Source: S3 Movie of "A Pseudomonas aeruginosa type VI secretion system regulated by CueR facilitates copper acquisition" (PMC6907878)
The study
The authors examine the H2 type VI secretion system (H2-T6SS), a machine that exports proteins from the bacterium, and ask how it relates to copper and to CueR, a transcriptional regulator involved in copper homeostasis.

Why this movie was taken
It compares live cells with and without the cueR gene. ClpV2, an energizing ATPase component of the H2-T6SS, is fused to sfGFP (green) and expressed from the chromosome; its localization is the readout of apparatus assembly. Cell bodies appear dark on a grey background (probably phase contrast; a Ph3 100x objective was used). Strains: wild type with empty vector (PAO1/EV), cueR deletion with empty vector (ΔcueR/EV), and the deletion carrying a cueR plasmid (ΔcueR/p-cueR). The strains appear to be shown one after another, named at top left; the first and last labels were checked. Cells were grown in LB to OD600 1.0 and placed on a PBS agarose pad. Each strain: 10 min, one image per 20 s, played at 10 frames per second. No clock or scale bar is seen in the frames checked.

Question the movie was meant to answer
Does ClpV2-sfGFP localization, in pattern or in the number of cells showing it, differ between the three strains?

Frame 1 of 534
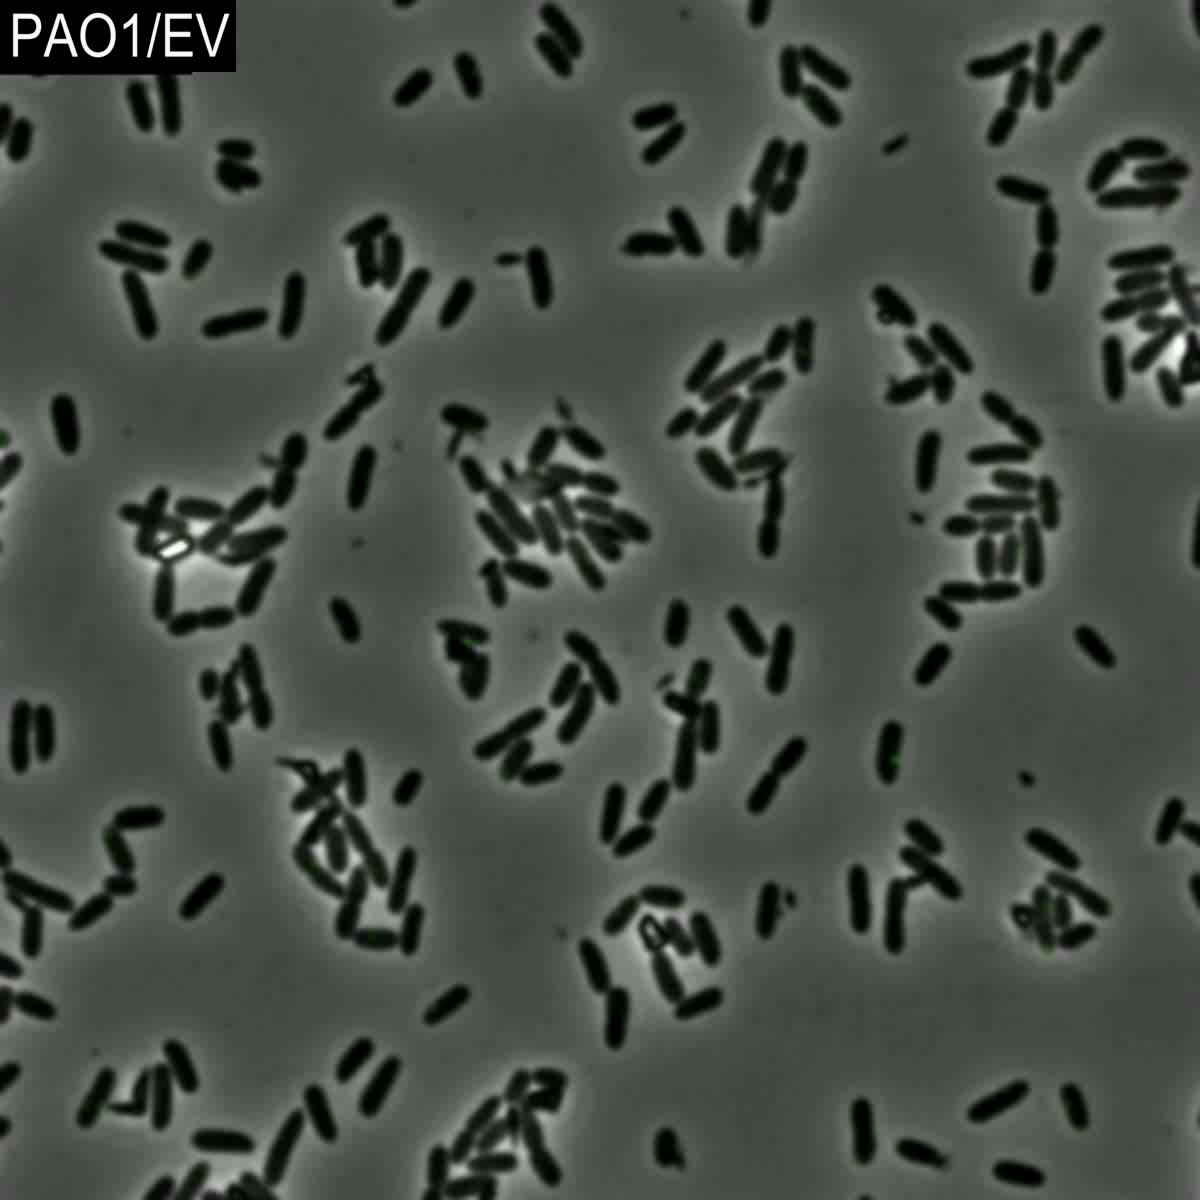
These Pseudomonas aeruginosa cells carry the H2-T6SS, a contractile machine that exports proteins through the envelope. In T6SSs generally, a sheath assembles around an inner tube on a membrane-anchored baseplate, then contracts and drives the tube and its effectors outward. A ClpV ATPase binds the contracted sheath and dismantles it, so the subunits can be reused [PMC4632598]. ClpV2 does this job for the H2 machine, so a ClpV2-sfGFP focus probably marks a sheath that has recently fired, whereas diffuse signal means ClpV2 is free in the cytoplasm. The experiment asks whether losing CueR, which in P. aeruginosa binds copper and switches on copper chaperone and export genes [PMC7922089], changes how many cells build the apparatus or where, and whether plasmid-borne cueR reverses any change.

Here the wild type with empty vector is mostly quiet. The rods lie singly, in end-to-end pairs that are probably recent divisions, and in clusters, and nearly all lack a distinct ClpV2 focus. The clearest spots, both faint, lie near the side of one isolated rod and in a small central cluster; a cell at the field's edge and a few others have weaker ones, in all about one cell in twenty. H2 assembly therefore seems rare in this population, though dim foci could go undetected, and a single frame cannot show whether these spots turn over.

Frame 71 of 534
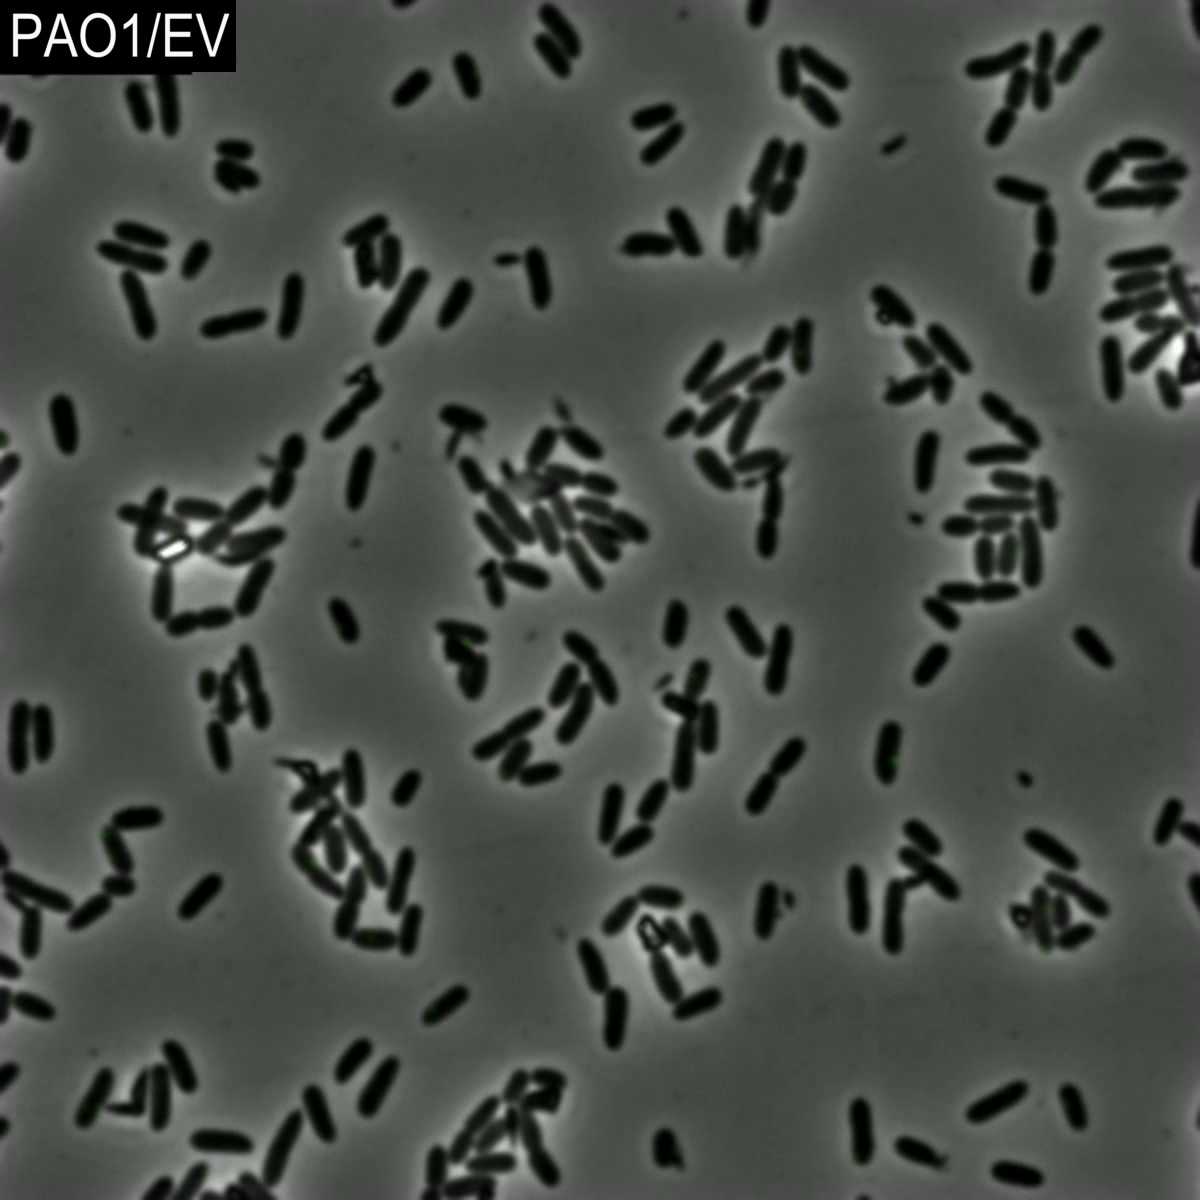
The wild-type population stays quiet over its first four minutes. No cell gains a convincing ClpV2 focus, and the few with signal are the same ones as before: the isolated rod and the small central cluster keep their faint spots at nearly unchanged brightness, while the spot in the cell at the field's edge has weakened. The single image at the start was therefore not just a lull between firings, although brief or dim foci could still be missed.

The isolated rod's spot stays in the same part of the cell. In other T6SS work, ClpV reaches a contracted sheath within seconds and the sheath falls apart over tens of seconds [PMC4632598], so a spot lasting minutes could mean slow disassembly, repeated firing at one site, or an inactive ClpV2 aggregate. Its steady brightness does not show the rise and fall expected of a single firing.

The cells do not visibly lengthen, divide or swim away, probably because the PBS pad supplies no nutrients and holds them in place. Low H2 activity here therefore describes cells that are probably not growing, the baseline for judging ΔcueR.

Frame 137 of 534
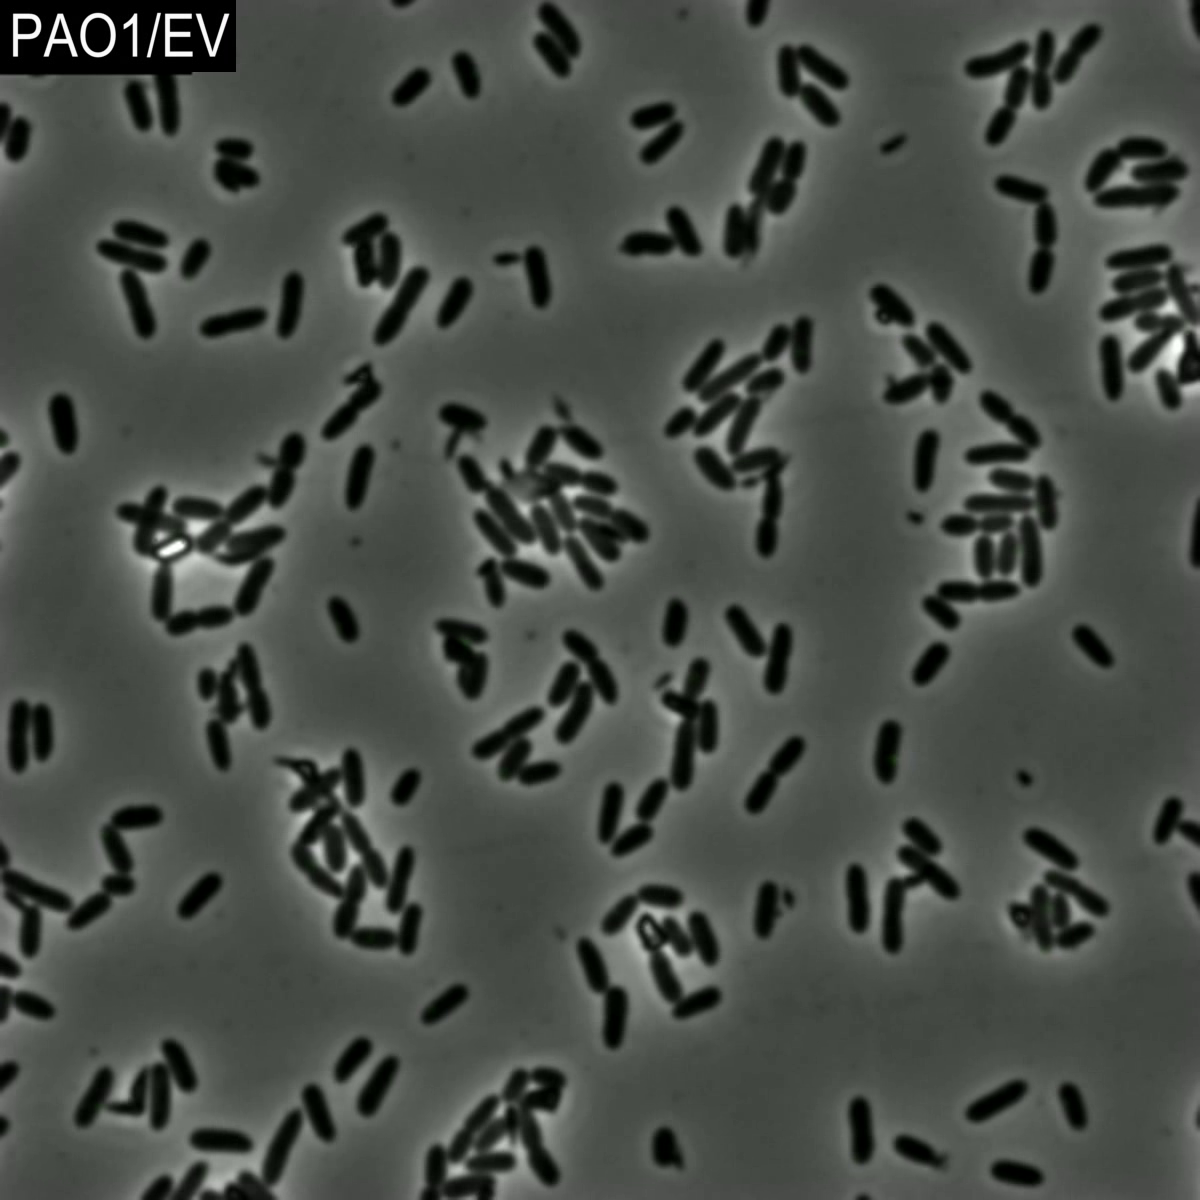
The wild-type cells still show almost no H2-T6SS activity. No cell gains a clear ClpV2-sfGFP focus over this interval, and the spot in the small central cluster, like that in the isolated rod, stays at one site and slowly fades. Sparse foci have now persisted through most of the wild-type sequence, so low assembly looks like the steady state of this strain on the pad rather than a pause before a burst.

Both spots have lasted nearly eight minutes. That persistence makes a single, quickly dismantled sheath unlikely, but it still cannot separate repeated firing at one site from a stalled sheath or a ClpV2 aggregate. Neighbouring rods, even those pressed together in clusters, show no obvious paired foci, so contact between sister cells does not visibly trigger the H2 machine here. The rods also keep their lengths and positions.

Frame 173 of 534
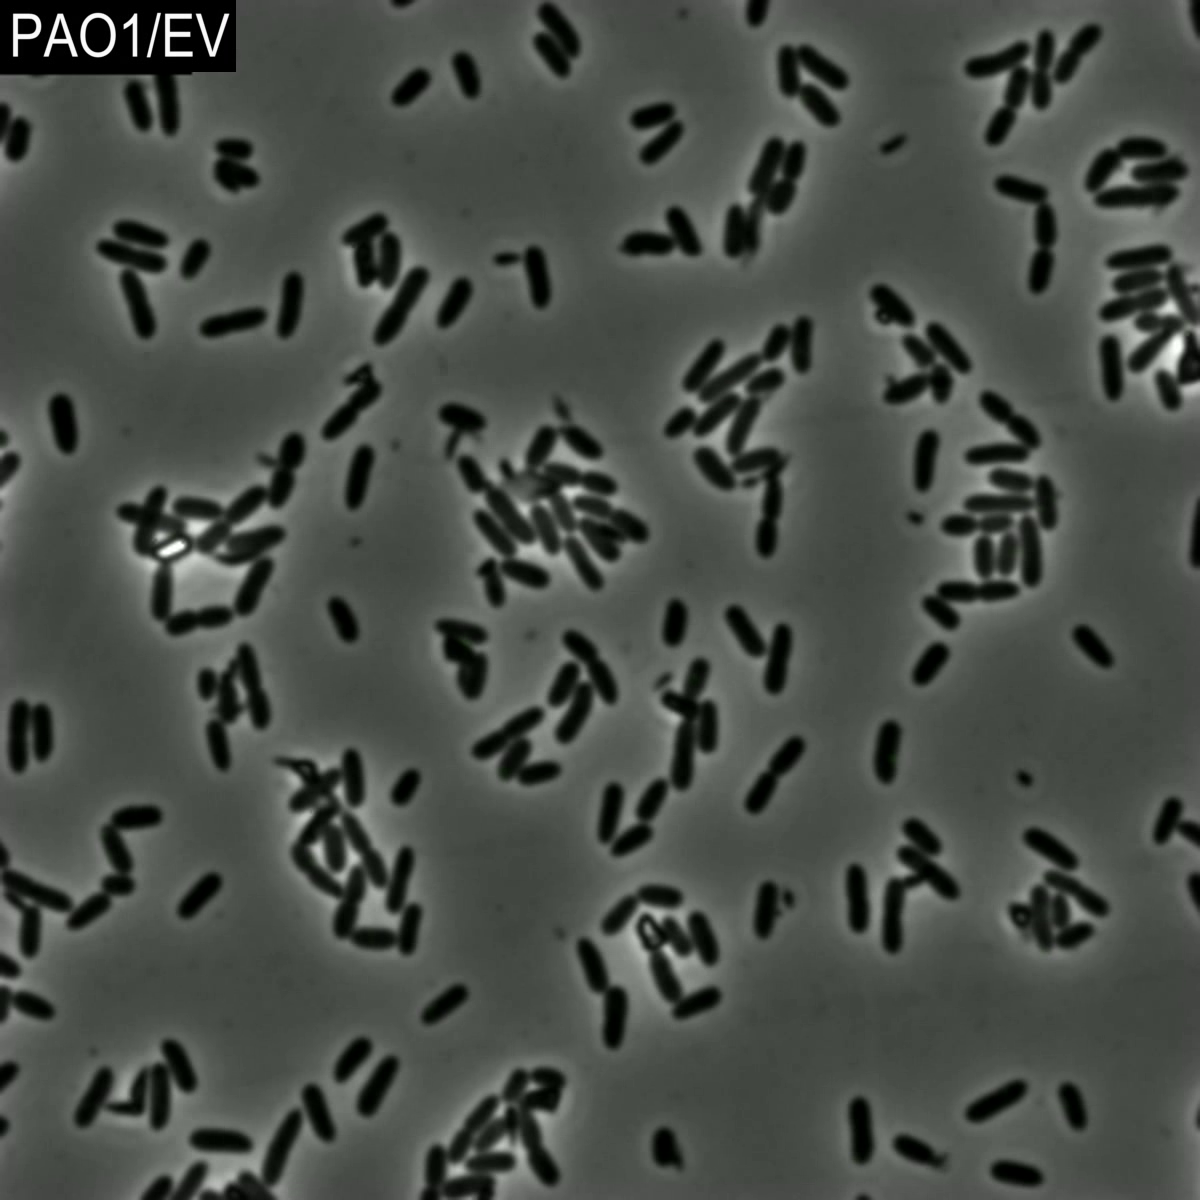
The wild-type cells gain no new ClpV2-sfGFP focus in these last two minutes. The spots in the isolated rod and the small cluster remain at their sites, now barely detectable, and weaker ones elsewhere drop out. Much of that loss comes in many places in the same instant, as video compression would produce, so it does not show sheaths being dismantled together. The slower fading beneath it, without replacement foci, fits bleaching or slow loss of old structures better than vigorous repeated firing, though it does not settle which.

Most cells also lack an obvious diffuse glow. If they held plenty of free ClpV2 and simply were not assembling sheaths, their cytoplasm might look evenly labelled, so the H2 cluster is probably expressed weakly here, although the display contrast could hide dim cytoplasmic signal. In other T6SSs, sheath disassembly takes tens of seconds [PMC4632598], so images 20 s apart should catch many firing events if they were common and bright enough. This sets a low wild-type baseline. More labelled ΔcueR cells would suggest that CueR normally restrains the machine, directly or through altered copper handling.

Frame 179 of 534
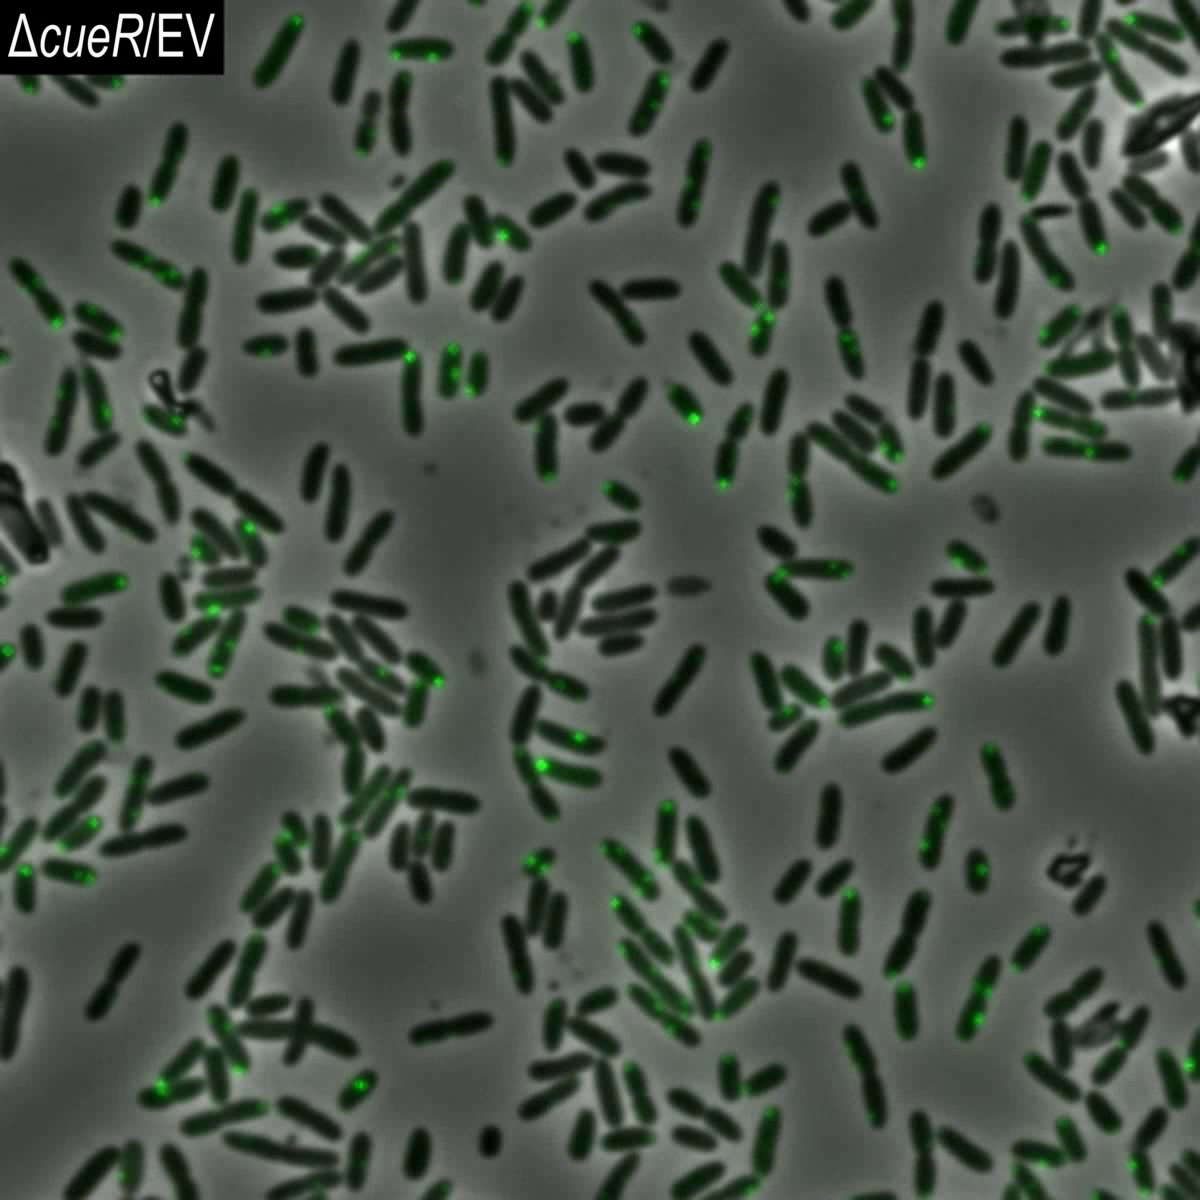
The movie has moved to a different population, ΔcueR with empty vector, and H2-T6SS assembly appears far more common here. Roughly four to five in ten rods carry one or more ClpV2-sfGFP foci, more often at poles than along the sides, against a few in a hundred wild-type cells. In this first look at the mutant, losing CueR goes with more localized ClpV2, as expected if CueR normally restrains the machine.

Most cells also glow diffusely, including many without a focus, so the mutant probably makes more ClpV2, rather than only recruiting an existing pool to sheaths. CueR might repress the H2 genes directly, or its loss might disturb copper handling and induce them indirectly; these images cannot tell. The response is uneven: rods without foci, some nearly dark, lie beside brightly labelled ones, even within clusters, so genetically matched cells differ in expression or assembly.

Whether foci turn over needs later images, and the complemented strain must show that cueR loss is the cause.

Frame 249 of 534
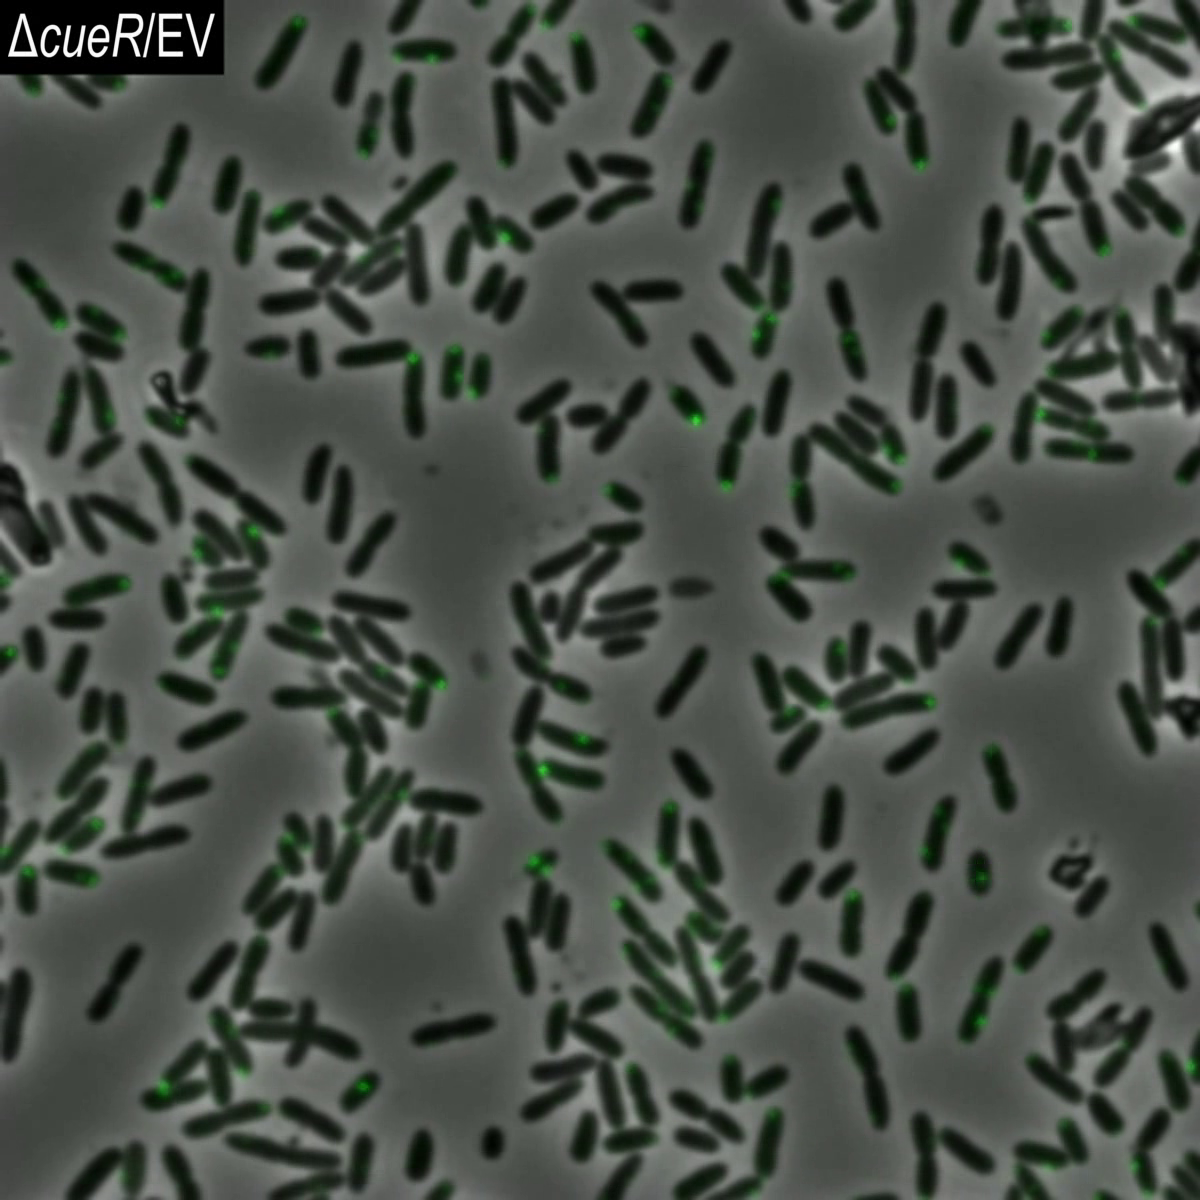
The ΔcueR cells mostly keep their ClpV2 where it was instead of visibly cycling it through new sheaths. Over these four minutes the brightest foci, including the polar spot in a short isolated rod and the spot where several rods meet, stay at the same sites, and no dark cell gains a clear new focus. That is longer than typical sheath disassembly in other T6SSs [PMC4632598] and weakens my earlier reading of each focus as one recently fired sheath. Stalled sheaths, repeated firing at fixed sites or ClpV2 aggregates would fit better.

One cell is a striking exception. In another short rod a single focus wanders through almost the whole cell, from mid-cell to one pole, to the other and back to mid-cell, often crossing most of the length between images. A machine anchored in the envelope could not travel like this, so it is probably a loose ClpV2 particle, such as an aggregate or a detached sheath; firing at successive sites is less likely because there is nearly always one focus of similar brightness.

Elsewhere foci and cytoplasmic glow fade together, which points to bleaching rather than coordinated disassembly; disassembly should return ClpV2 to the cytoplasm. The difference between labelled and dark neighbours persists, so it was probably set during growth in LB.

